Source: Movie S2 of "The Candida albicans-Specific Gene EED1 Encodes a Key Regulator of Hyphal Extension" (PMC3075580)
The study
The authors examine what EED1, a gene of previously unknown function that is expressed during oral infection, does in the growth and shape of the fungus Candida albicans. They compare wild type cells with mutants lacking the gene, on plastic, on glass and during infection of human oral epithelial cells.

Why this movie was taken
It follows the deletion mutant (eed1Δ) on a plastic Petri dish in RPMI1640 medium at 37°C and 5% CO2, conditions in which surface contact can change cell shape. A companion movie (Movie S1) shows wild type strain SC5314 under the same conditions. The mutant was made in two strain backgrounds; which one is filmed is not stated. No host cells are present. Single panel, greyscale, with no fluorescent marker described; Zeiss AxioObserver.Z1 microscope. The printed clock (h:min:s) runs from 0 to about 18 h 10 min, which over 219 frames works out at about 5 min per frame. Scale bar 20 µm.

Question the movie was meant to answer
How do the mutant cells grow on plastic over time, and what happens to their shape and their attachment to the surface?

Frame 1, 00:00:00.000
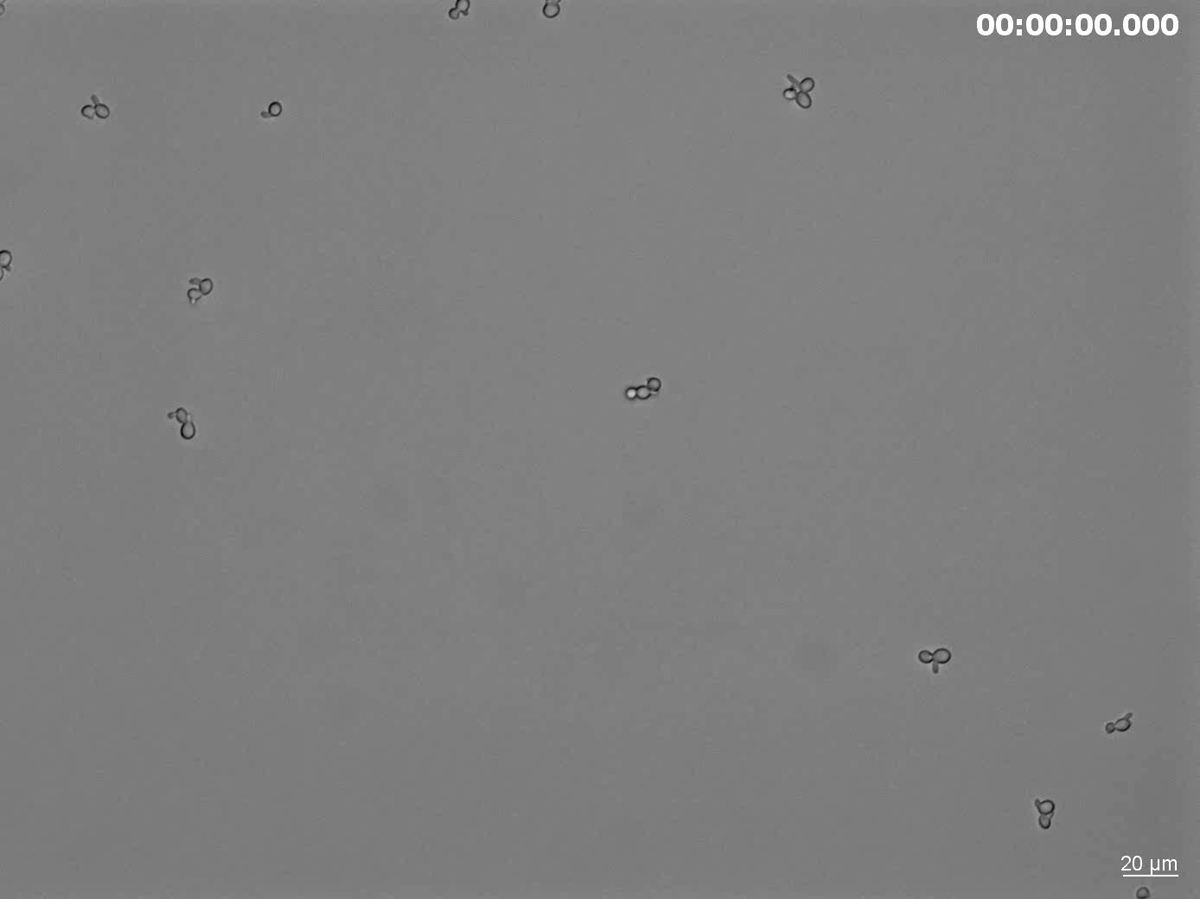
Candida albicans can grow as budding yeast or as hyphae, and this film asks whether cells lacking EED1 can make that switch and sustain it. In wild type, warmth, CO2 and a serum-like or nutrient-limited medium such as RPMI signal partly through the Ras1–cAMP–PKA pathway and Efg1, while repression by Nrg1 is relieved. Actin, formins and a vesicle cluster at the tip, the Spitzenkörper, then focus wall growth on one point, so the cell extends a narrow tube. The hyphal programme also places adhesins such as Als3 and Hwp1 on the wall, linking shape to attachment. Starting a tube and maintaining it are separable steps, and the deletion could affect either, or adhesion.

Here the mutant cells are sparse, as singles or groups of two to four, probably mothers with unseparated daughters. Most round bodies are about 5 µm across, and many already bear a stubby projection roughly 2 µm wide and a few micrometres long. These are probably young germ tubes, narrower than typical buds, so polarised growth appears to have started without EED1, and induction probably preceded clock zero. Some could still be small buds; only further elongation will tell. One still frame cannot show how firmly the cells are attached.

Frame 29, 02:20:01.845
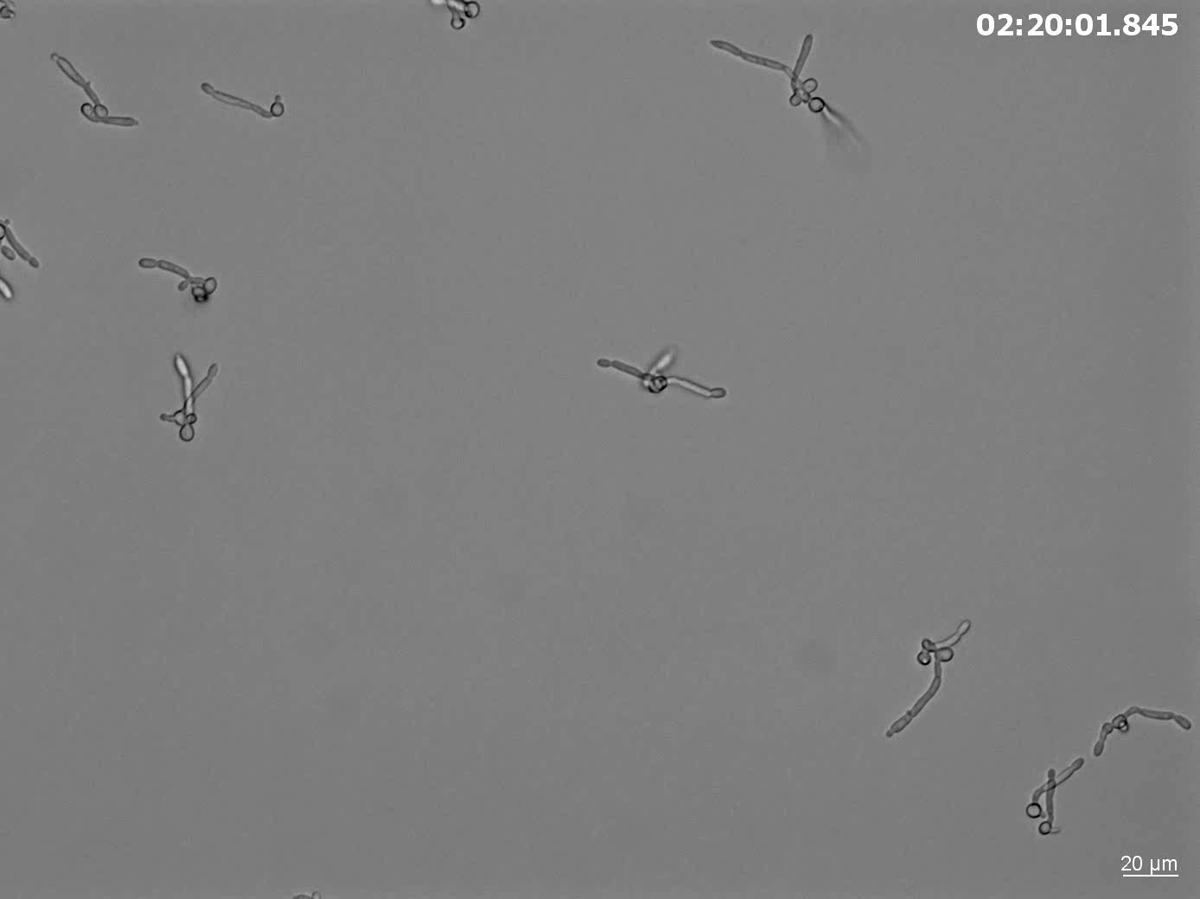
The mutant cells do start filaments, but the tips are not staying in pure tube-extension mode. The stubs seen at the start lengthened, so most were germ tubes. One single cell's tube reached about 25 µm, growing roughly 0.2 µm/min for the first hour and about 0.13 µm/min afterwards. From about 1 h 35 min small knobs appeared at several tube ends, in the central cluster by 1 h 45 min, and by now many tips carry an oval swelling beyond a constriction, with constrictions further back in some filaments. Growth is probably spreading from a focused tip to a broader area of wall, as in budding or pseudohyphal growth, though septa are not resolved. Some mothers also carry a new short outgrowth, more like a bud than a second tube.

Several clusters hold position, while some of their tubes tilt out of focus, probably lifting off the plastic. A single cell and a cluster drifted the same way through the field while growing, probably carried by fluid, so at least these were not attached. Comparison with wild type is needed to call this weak adhesion.

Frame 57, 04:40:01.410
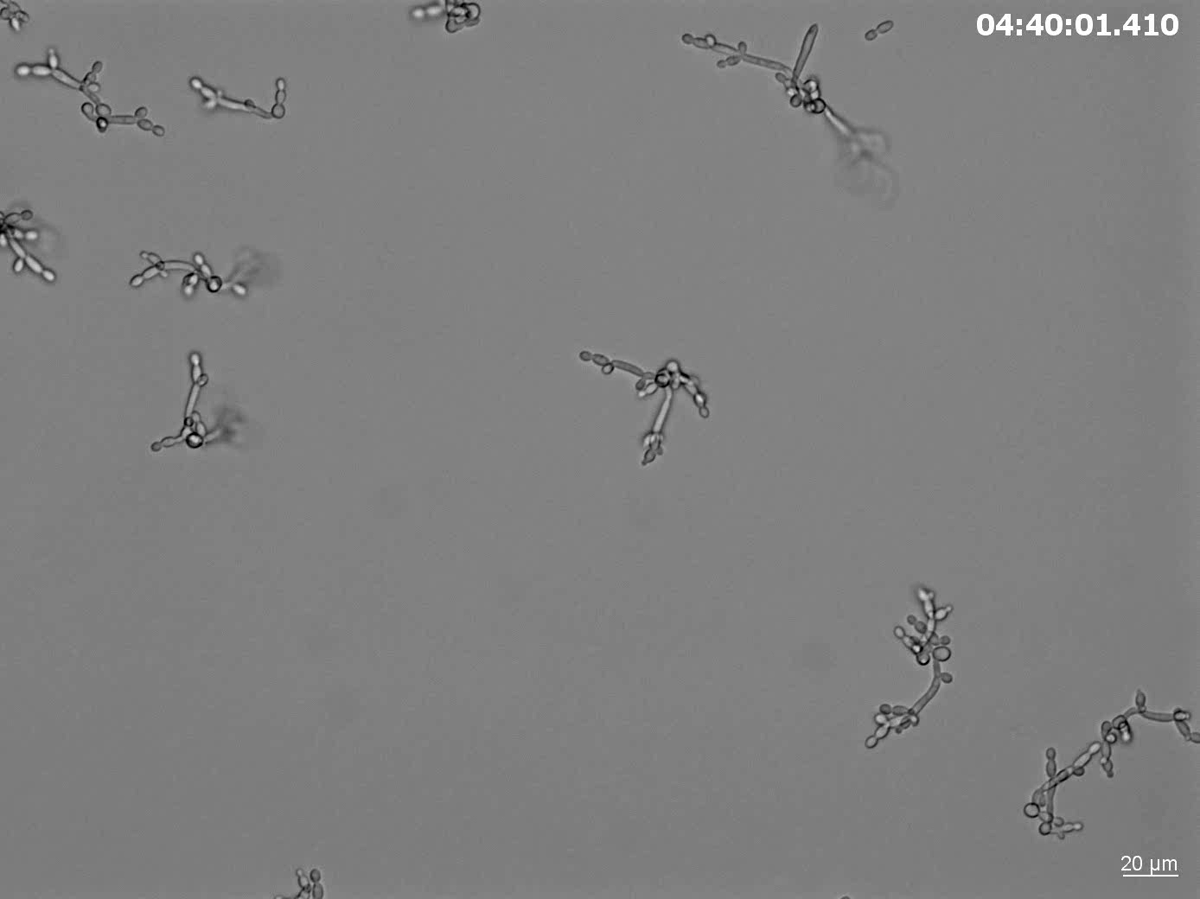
The mutant filaments have largely stopped extending as tubes and now multiply by budding. The oval tip swellings of the last note became short cells that budded in turn. The first side buds, visible from about 2 h 20 min, enlarged and multiplied, mostly beside the constrictions, and by 3 h 30 min many filaments were branching. Buds of roughly 4–6 µm now form chains and clumps, while the original tube segments stay narrow and little changed. This favours a return towards yeast-like growth over continued hyphal extension: polarity is probably being re-established at new bud sites near septa instead of held at one tip. One filament in the upper cluster is an exception, lengthening by about 5 µm to a tapered, unbudded tip.

In the central cluster, a long tube swung through more than 90° between 3 h 35 min and 4 h 40 min, and a second arm followed it round from about 4 h, while the third held direction; the two that swung were probably not fixed along their length. Shedding has also begun. A cell with a small bud hung beneath the upper cluster until 3 h 35 min; at 3 h 40 min the cluster lacked it and a matching pair lay loose about 10 µm away, then drifted past.

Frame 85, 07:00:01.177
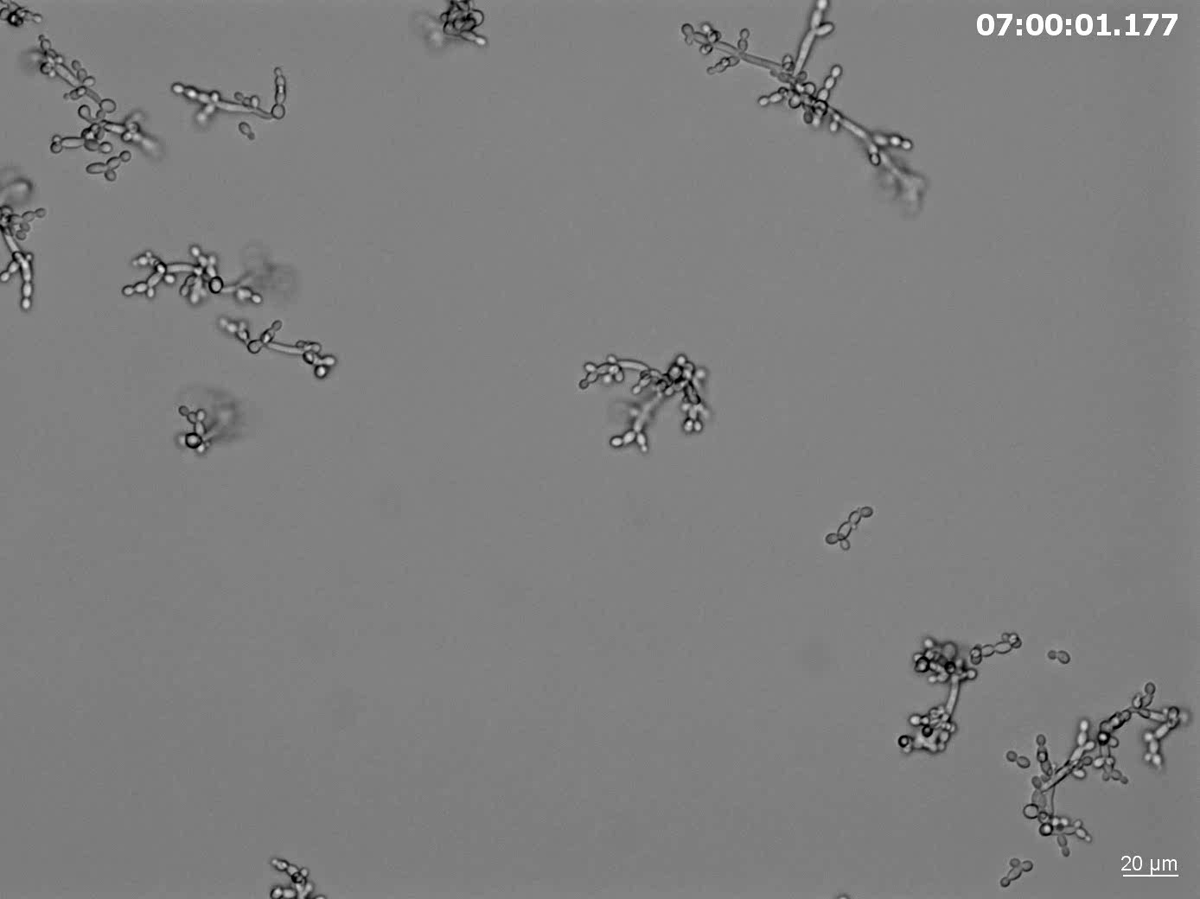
The mutant's progeny now grow as budding yeast, and pieces are leaving the clusters. One short chain stood beside the cluster at the lower margin until about 4 h 50 min, then drifted through the field at roughly 2 µm/min, followed by a budded pair moving the same way, probably carried by fluid. The chain enlarged a side bud as it travelled and made no tube, so the budding shape persists away from the filaments. In other work, yeast daughters separate through Ace2-dependent septum-degrading enzymes, whose genes hyphae keep repressed through Efg1 (PMC4398349); relief of that repression may contribute here.

Even the exceptional unbudded filament in the upper cluster now bears side buds. Older clusters mostly hold position, but their arms shift: the central tube swung again by 5 h 05 min, and a budded branch at lower right rolled into a clump by 5 h 50 min, then released a budded chain by 7 h. Between 6 h 40 min and 6 h 45 min a lower-left cluster lost its upright tube and a budded side arm as one connected piece, which turned and drifted off while the founder cell stayed. Whether the tube's base broke or a septum parted is not resolved.

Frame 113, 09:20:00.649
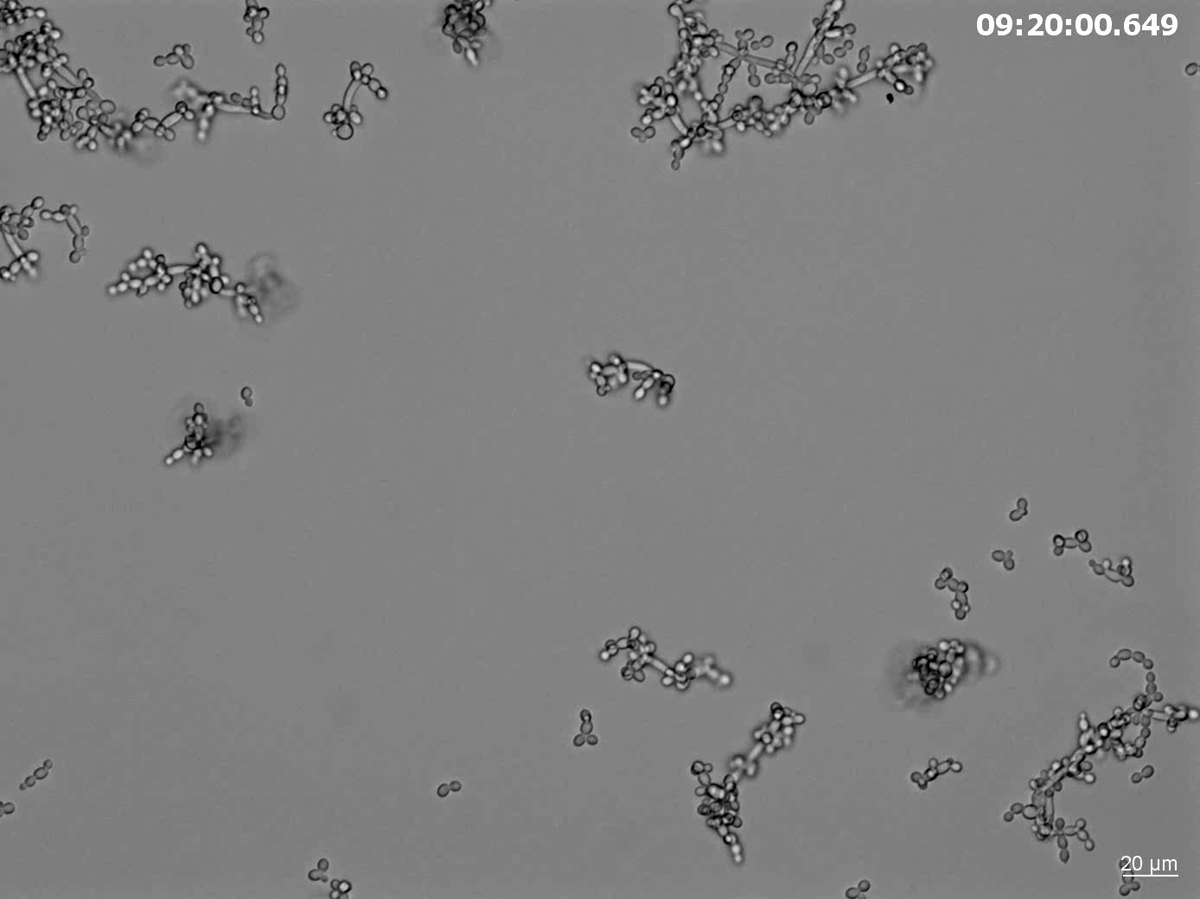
The mutant cells keep multiplying as budding yeast, and the population is now spreading by moving pieces as well as dividing. Between 7 h 30 min and 7 h 35 min the central cluster lost two of its arms as one connected piece, which moved off at about 5 µm/min. One arm stayed in place, so attachment differed within one cluster; whether a tube snapped or a septum parted is unresolved.

Other filament-bearing groups travel the same way at roughly 4–5 µm/min, probably carried by fluid. The arm that had parted from the lower-left cluster lodged against the upper cluster by 7 h 45 min, and another group joined it by about 8 h 30 min, so that cluster's enlargement reflects capture as well as budding. Another rolled along the upper-left cluster, then sat apart from it by 9 h 20 min. Cell–cell contact may therefore hold some pieces better than plastic does.

Budded groups of two to five cells are now common, especially near the lower-right clusters, consistent with shedding, and none shows a new long tube.

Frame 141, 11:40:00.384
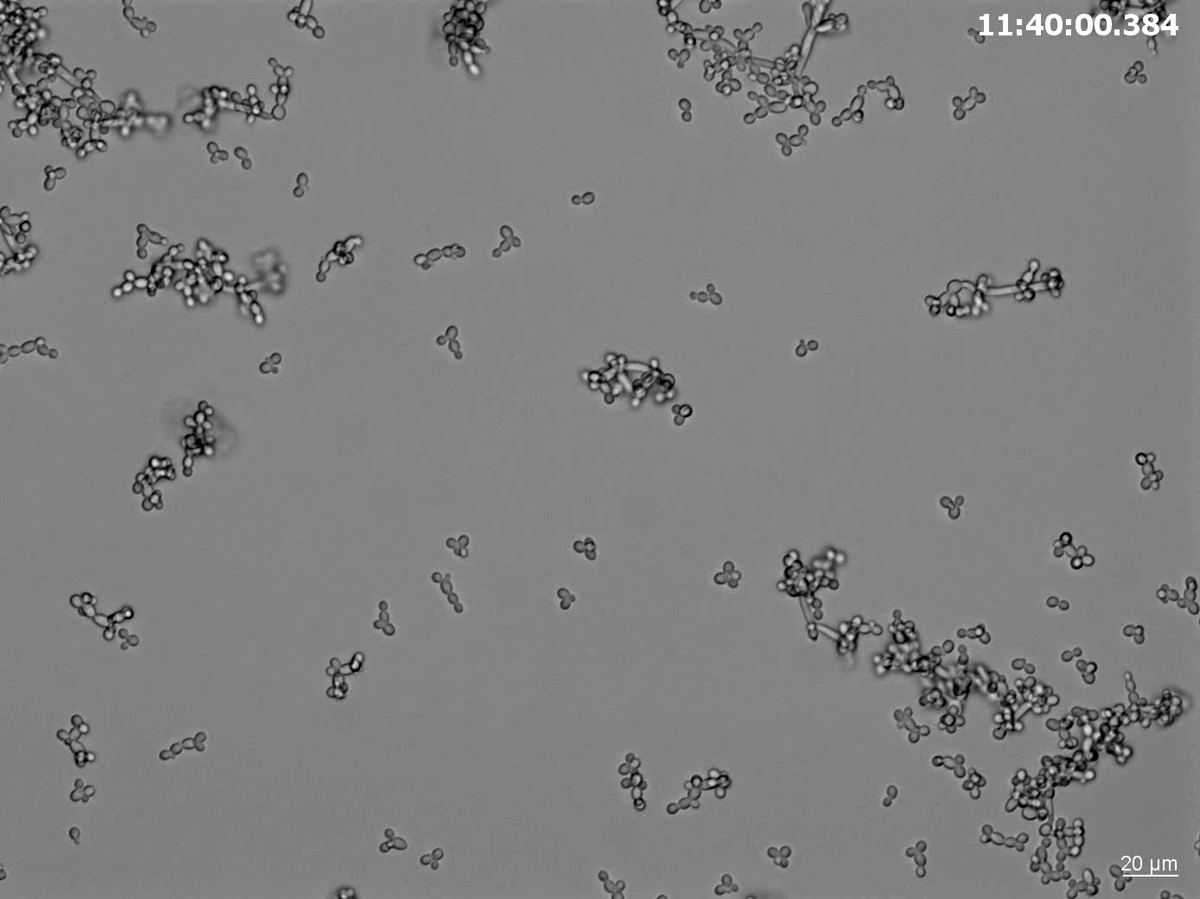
The mutant population has now become mainly dispersing budding yeast. Groups of two to six round or oval cells, roughly twice as many as before, are scattered across formerly bare plastic. None shows a new long tube, while the original tube segments persist inside the clusters, so the return to budding holds across successive divisions. Division, shedding and arrivals from outside the field probably all contribute to the increase, and I cannot separate them.

Capture by clusters proves partly reversible, weakening my suggestion that cell–cell contact holds pieces better than plastic. A drifting filament-bearing group touched the central cluster by 10 h 40 min, hung there for about 10 minutes, slid around it from 10 h 55 min and was clear by about 11 h 15 min; the cluster itself stayed put. The upper cluster gave up a large piece by about 11 h 10 min. At lower right, though, arriving groups have lodged and bridged neighbouring clusters. Adhesion therefore varies between cells. Reduced hypha-associated adhesins could explain the loose progeny: in other media, eed1Δ cells express less HWP1 and ALS1 (PMC8222383), but expression is not shown here.

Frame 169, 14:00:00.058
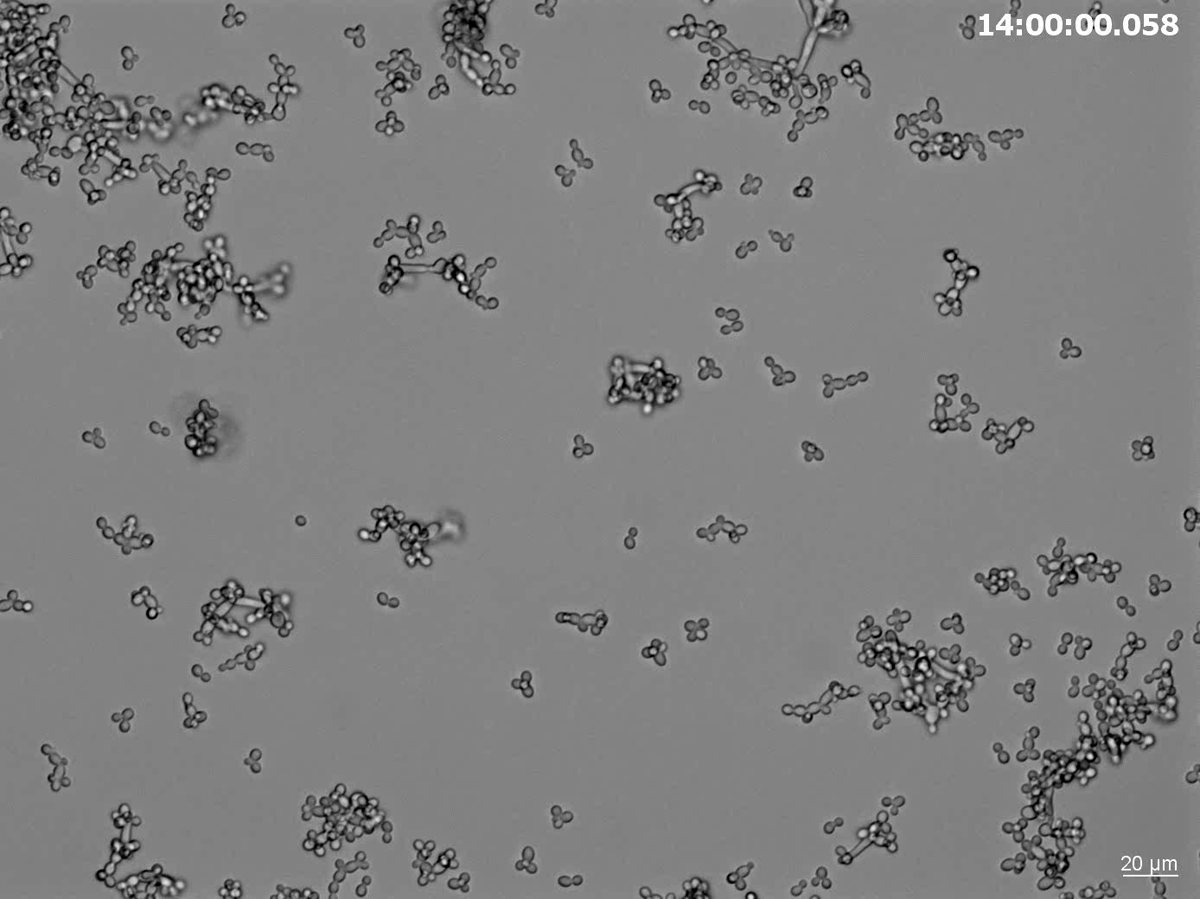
The mutant cells keep budding as yeast, and few pieces stay fixed. Small groups multiply across the plastic and older clusters thicken, yet no new long tubes appear, even though new bare surface is always within reach. In other work, Ume6 helps sustain the hyphal programme after Nrg1 is first cleared (PMC6336421), and UME6 expression is lower in eed1Δ (PMC8222383); loss of EED1 may disable that maintenance step. Farnesol or medium depletion could also favour yeast, but the wild type, in a denser field, still forms only hyphae at this time, so depletion alone is unlikely.

The bridge at lower right was temporary: the group spanning the two clusters was free by 11 h 50 min and moved off at about 2 µm/min, and a tube-bearing group that had touched the first cluster cleared it by 11 h 55 min. The clusters now stand apart. Two similar groups lodged on or beneath the left-hand cluster between 12 h 20 min and 12 h 45 min, and left by 13 h 15 min and 13 h 45 min. Another slid around the central cluster, which stayed put and grew more compact. A large budded clump entered at lower left, so arrivals and losses prevent counts from giving a division rate.

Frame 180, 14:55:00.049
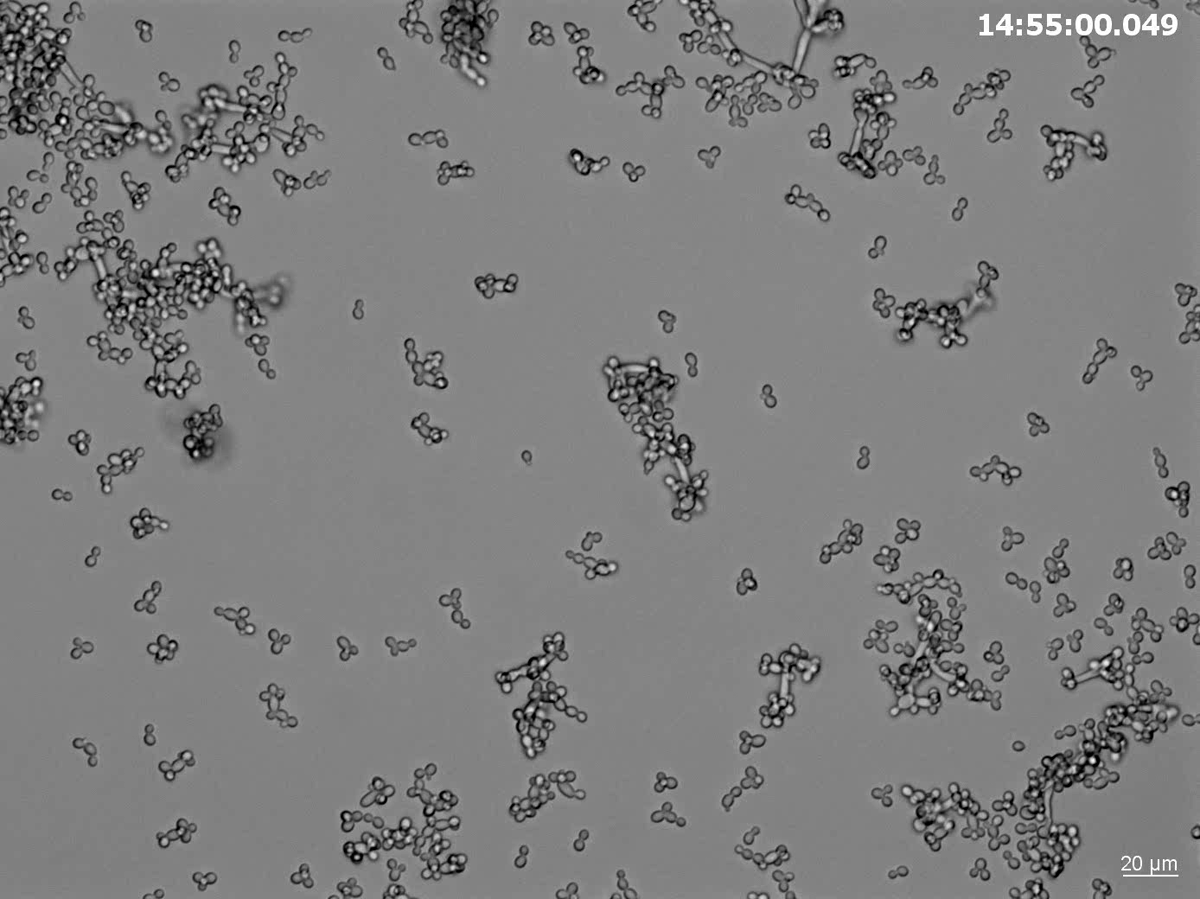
The mutant's budded groups keep dispersing as yeast, and the way they move indicates that fluid carries them. Larger tube-bearing groups travelled at about 3–4 µm/min, a four-to-five-cell chain at about 2 and a two-cell group nearer 1, all in the same general direction. Bigger groups may stand higher in the flow, where it is faster, but across many pieces size predicts speed only weakly, so passing contact with the plastic probably matters as well.

Cell–cell contact again proves brief. One group met the central cluster by about 14 h 25 min, slid to its far side within 10 minutes and was clear by 14 h 40 min. A second group turned through about 90° and now touches the same cluster, which stayed put; I cannot tell whether it will hold. The left-hand cluster has also gained groups at its edge.

The large clump that entered at lower left is probably the one now downstream, and it carries a tube. Small groups are denser near the lower-right clusters, and none shows a new long tube.

